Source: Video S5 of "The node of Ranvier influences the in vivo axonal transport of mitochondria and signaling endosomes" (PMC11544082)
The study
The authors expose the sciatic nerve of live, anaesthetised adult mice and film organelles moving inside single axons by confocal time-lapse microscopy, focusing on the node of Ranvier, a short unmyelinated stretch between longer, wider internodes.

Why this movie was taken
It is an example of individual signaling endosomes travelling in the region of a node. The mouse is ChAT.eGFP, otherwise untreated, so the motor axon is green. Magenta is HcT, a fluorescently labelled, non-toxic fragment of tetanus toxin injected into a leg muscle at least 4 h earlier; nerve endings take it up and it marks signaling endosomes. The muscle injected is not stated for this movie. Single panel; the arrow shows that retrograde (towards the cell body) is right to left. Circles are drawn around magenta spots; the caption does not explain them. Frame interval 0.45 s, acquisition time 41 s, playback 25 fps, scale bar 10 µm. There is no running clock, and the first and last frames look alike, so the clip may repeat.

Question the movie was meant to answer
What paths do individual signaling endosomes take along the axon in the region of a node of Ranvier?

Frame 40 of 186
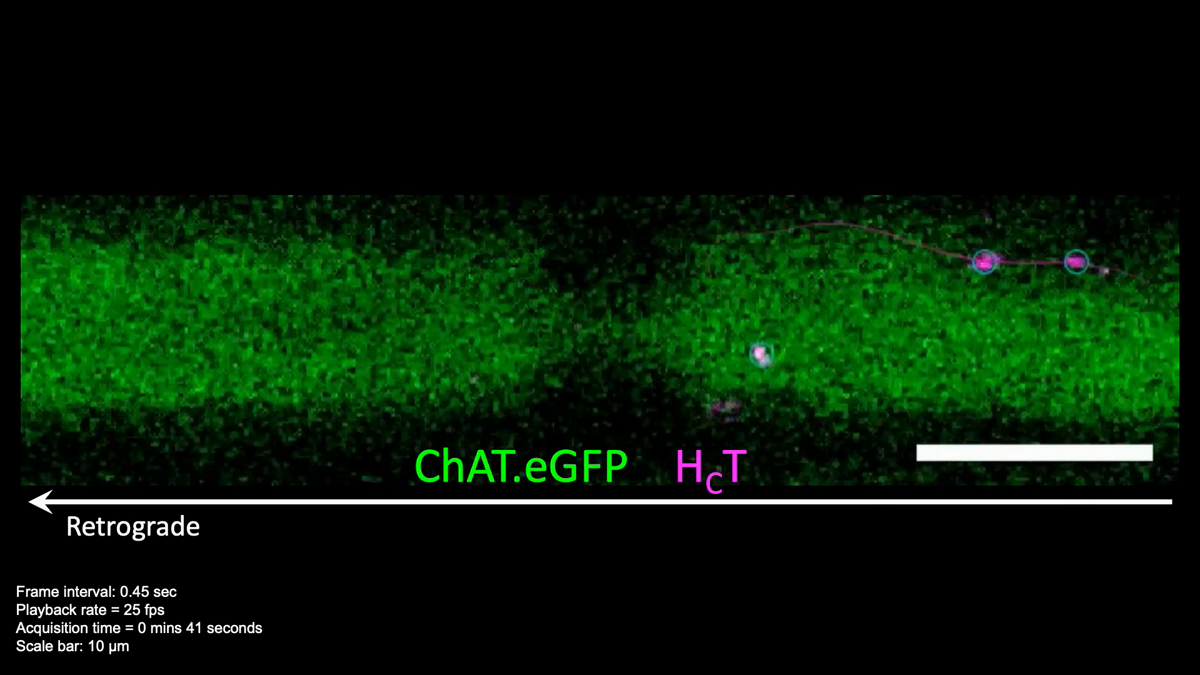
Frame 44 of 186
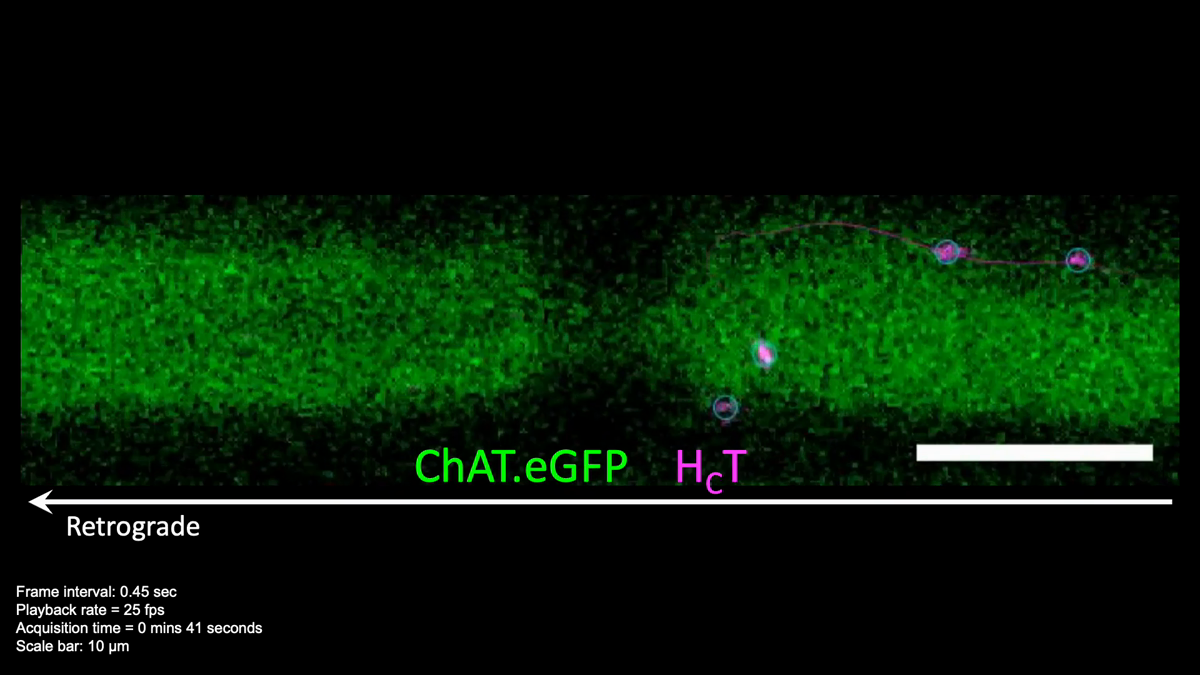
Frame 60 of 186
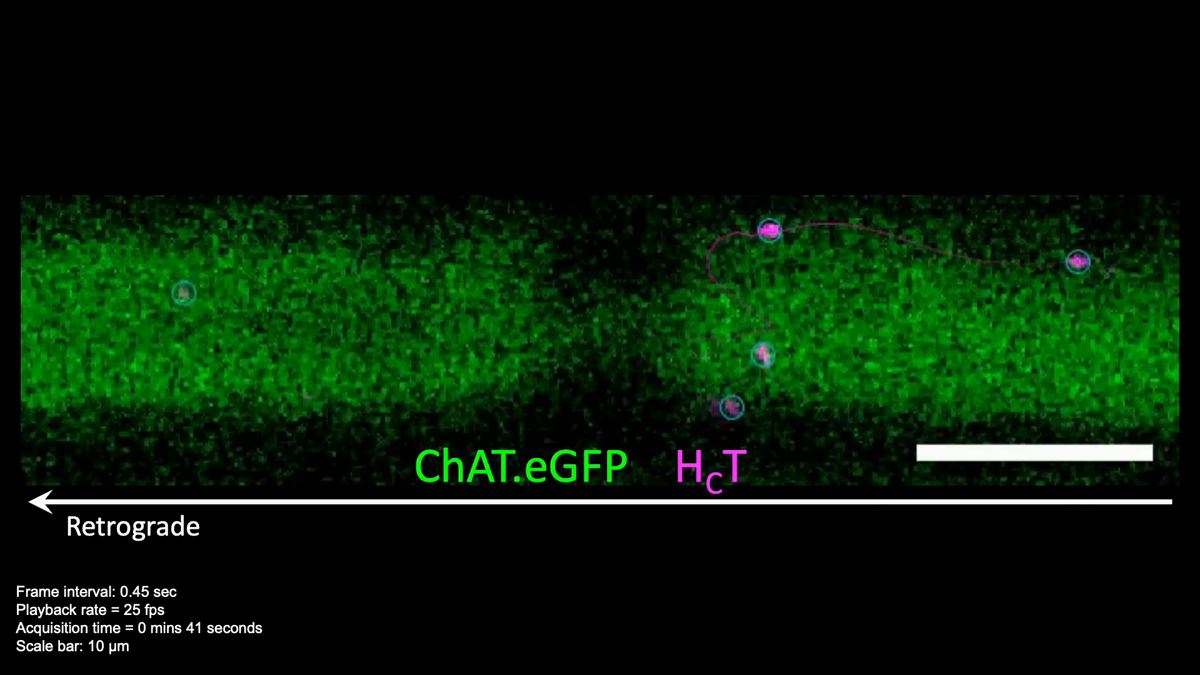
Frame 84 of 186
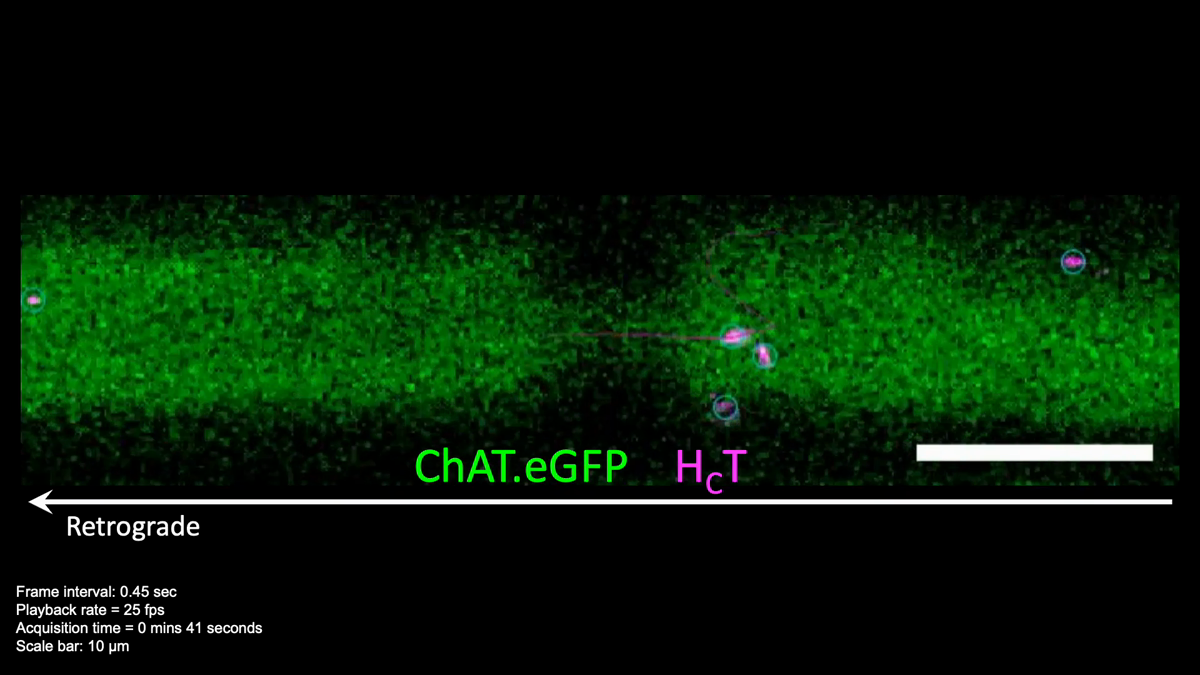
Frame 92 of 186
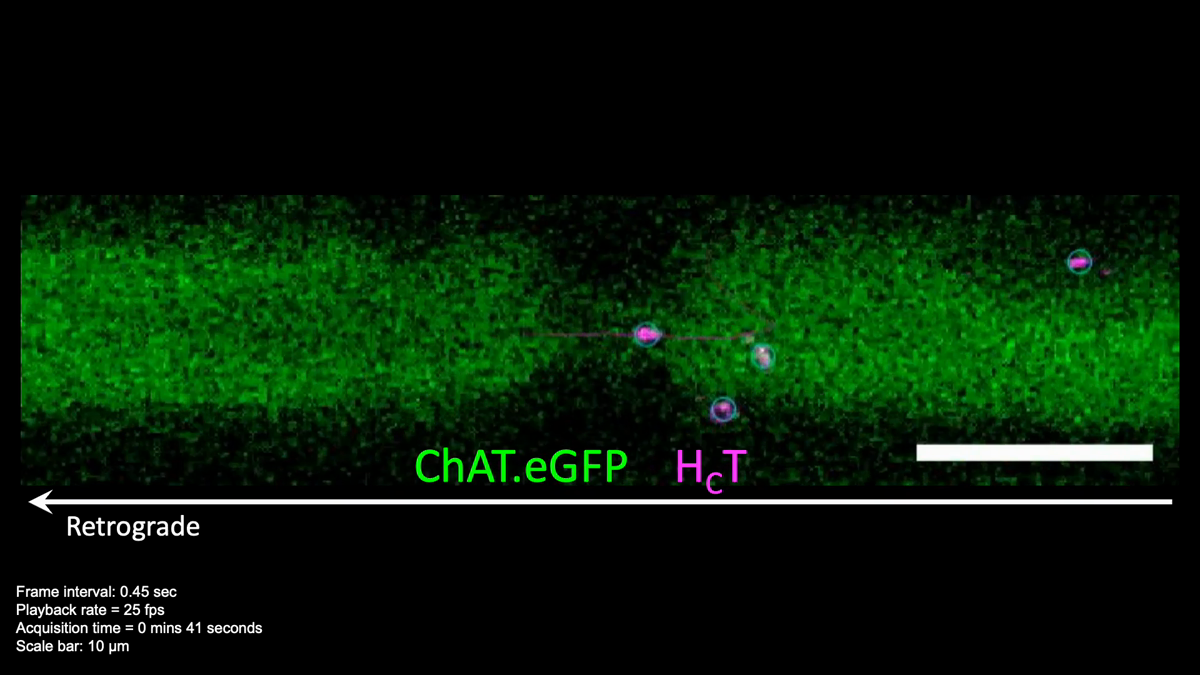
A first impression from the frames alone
A carrier rounds the internode's end, backtracks about 3 µm into the core, then enters the node. Seen in frames: the carrier follows the outer dim eGFP border (48-60), curves around the blunt end of the internode (64-69), cuts inward while moving back toward the muscle (69-79), then turns onto a straight path through the neck (84-92). The turn is wide and smooth, so it is not simply a back-step on a straight track. Inference: peripheral microtubules may curve or end in the paranodal bulb, requiring transfer to tracks that enter the node. Kinesin-driven return along an oblique microtubule is an alternative. A core carrier entered without such a loop, so the route may depend on starting depth and lateral position.

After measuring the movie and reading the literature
Endosome loops backwards before entering a nerve node
One endosome travelling along the edge of a living mouse motor axon rounds the muscle-side end of the internode, runs about 3 µm backwards into the axon's middle, and only then enters the narrow node, a path the authors filmed, drew and described themselves.

First, what could not be tested: microtubules, motors and depth were not imaged, so the cause of this loop is untested. The loop itself is seen, in one carrier: 1 of 2 linked entries in this movie and 0 of 10 in mmc5.

The carrier runs along the dim upper margin of the muscle-side internode, rounds the blunt end at frame 68, travels 2.85 µm back towards the muscle while moving 3.06 µm into the core in 1.8 s, then heads into the neck. A second linker gives the same 2.85 µm. Stationary spots wobble by about 0.1 µm, and the stationary spot near the inner corner is detected separately throughout, so drift and identity exchange are excluded.

The most likely reading, at about 45%, is travel on a curved or oblique microtubule and then a move to an axial track. For it, there is no slowing at the outer turn, and the inward leg lies up to 4 µm from the margin leg, so the carrier did not simply retrace its path. A short kinesin-driven reversal on an oblique track is nearly as likely (35%), because a switch between 0.45 s samples cannot be seen and axonal microtubules usually share one polarity. Steering round stationary organelles is also possible.

Several measurements go against a stronger claim. The slowing at the inner corner is not special: 7 of 66 steps in the track are as slow, at seven places. A core carrier lingers near the same corner for about 2.3-2.7 s, but the paper already reports slowing and pausing at and just distal to nodes (Fig. 5) and endosome accumulation there (Fig. 2). Margin carriers in mmc5 enter without looping, so the first reader's idea that starting position sets the route is not supported, though the numbers are too small to exclude a difference. Two larger back-steps that my linkers gave in mmc5, 3.6 and 3.07 µm, proved to be joins between different spots. The lower-margin carrier here never reaches the node before the clip ends.

The event is in the source paper. Figure 4A draws this carrier's whole path and calls it S-shaped; the text offers altered microtubule distribution or circling of dense organelles. The supplement text adds no trajectory data. The nearest other paper opened, PMC7873188, reports pauses and reversals at microtubule ends in worm axons, without a node. Only dimensions, speeds and a small count are added here. I score it low.

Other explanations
1) Brief kinesin-driven reversal along an oblique microtubule (about 35%). For: 2.85 µm net anterograde at up to 3.1 µm/s; axonal microtubules usually share one polarity (established knowledge; stated in PMC7873188), so backward motion would favour a motor switch. Against: no slowing at the outer turn and a different projected path; a switch between samples is not excluded. 2) Steering round stationary organelles (about 17%). For: a stationary HcT spot about 1 µm from the inner corner; organelles accumulate in this region; the authors propose this cause among others. Against: no mitochondrial label here. 3) Oblique or helical 3D path seen in one plane: can modify any of these; untestable here. 4) Drift, identity exchange or overlay artefact (<3%): excluded by stationary spots, separate detections and a second linker.

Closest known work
PMC11544082 (source, opened: passages, figures 2-5, supplement text) is the nearest: same event, same name for the path, essentially the same explanation. Left as new: only the loop's dimensions, speeds and the 1 of 12 count. PMC7873188 (opened, passages): in C. elegans motor neurons, synaptic vesicle precursors pause at microtubule ends, move to a neighbouring microtubule, and sometimes reverse there; different cargo, no myelin or node, and no 2D loop in the passages read. PMC6579510 (opened, passages): zebrafish mitochondria with brief reversals, no node described. PMC3876979 (opened, passages): mitochondria through nodes of mouse saphenous nerve; no looping path in the passages read.

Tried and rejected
Drift; swap with the stationary spot; duplicated frames as the cause. The margin-start rule (0 of 10 in mmc5). Two large mmc5 back-steps, 3.6 and 3.07 µm, both linking errors after checking. My own earlier use of the inner-corner slowing as a sign of track transfer: weakened, as such slow steps occur at seven places. Tracking the circular carrier in mmc7: too crowded.

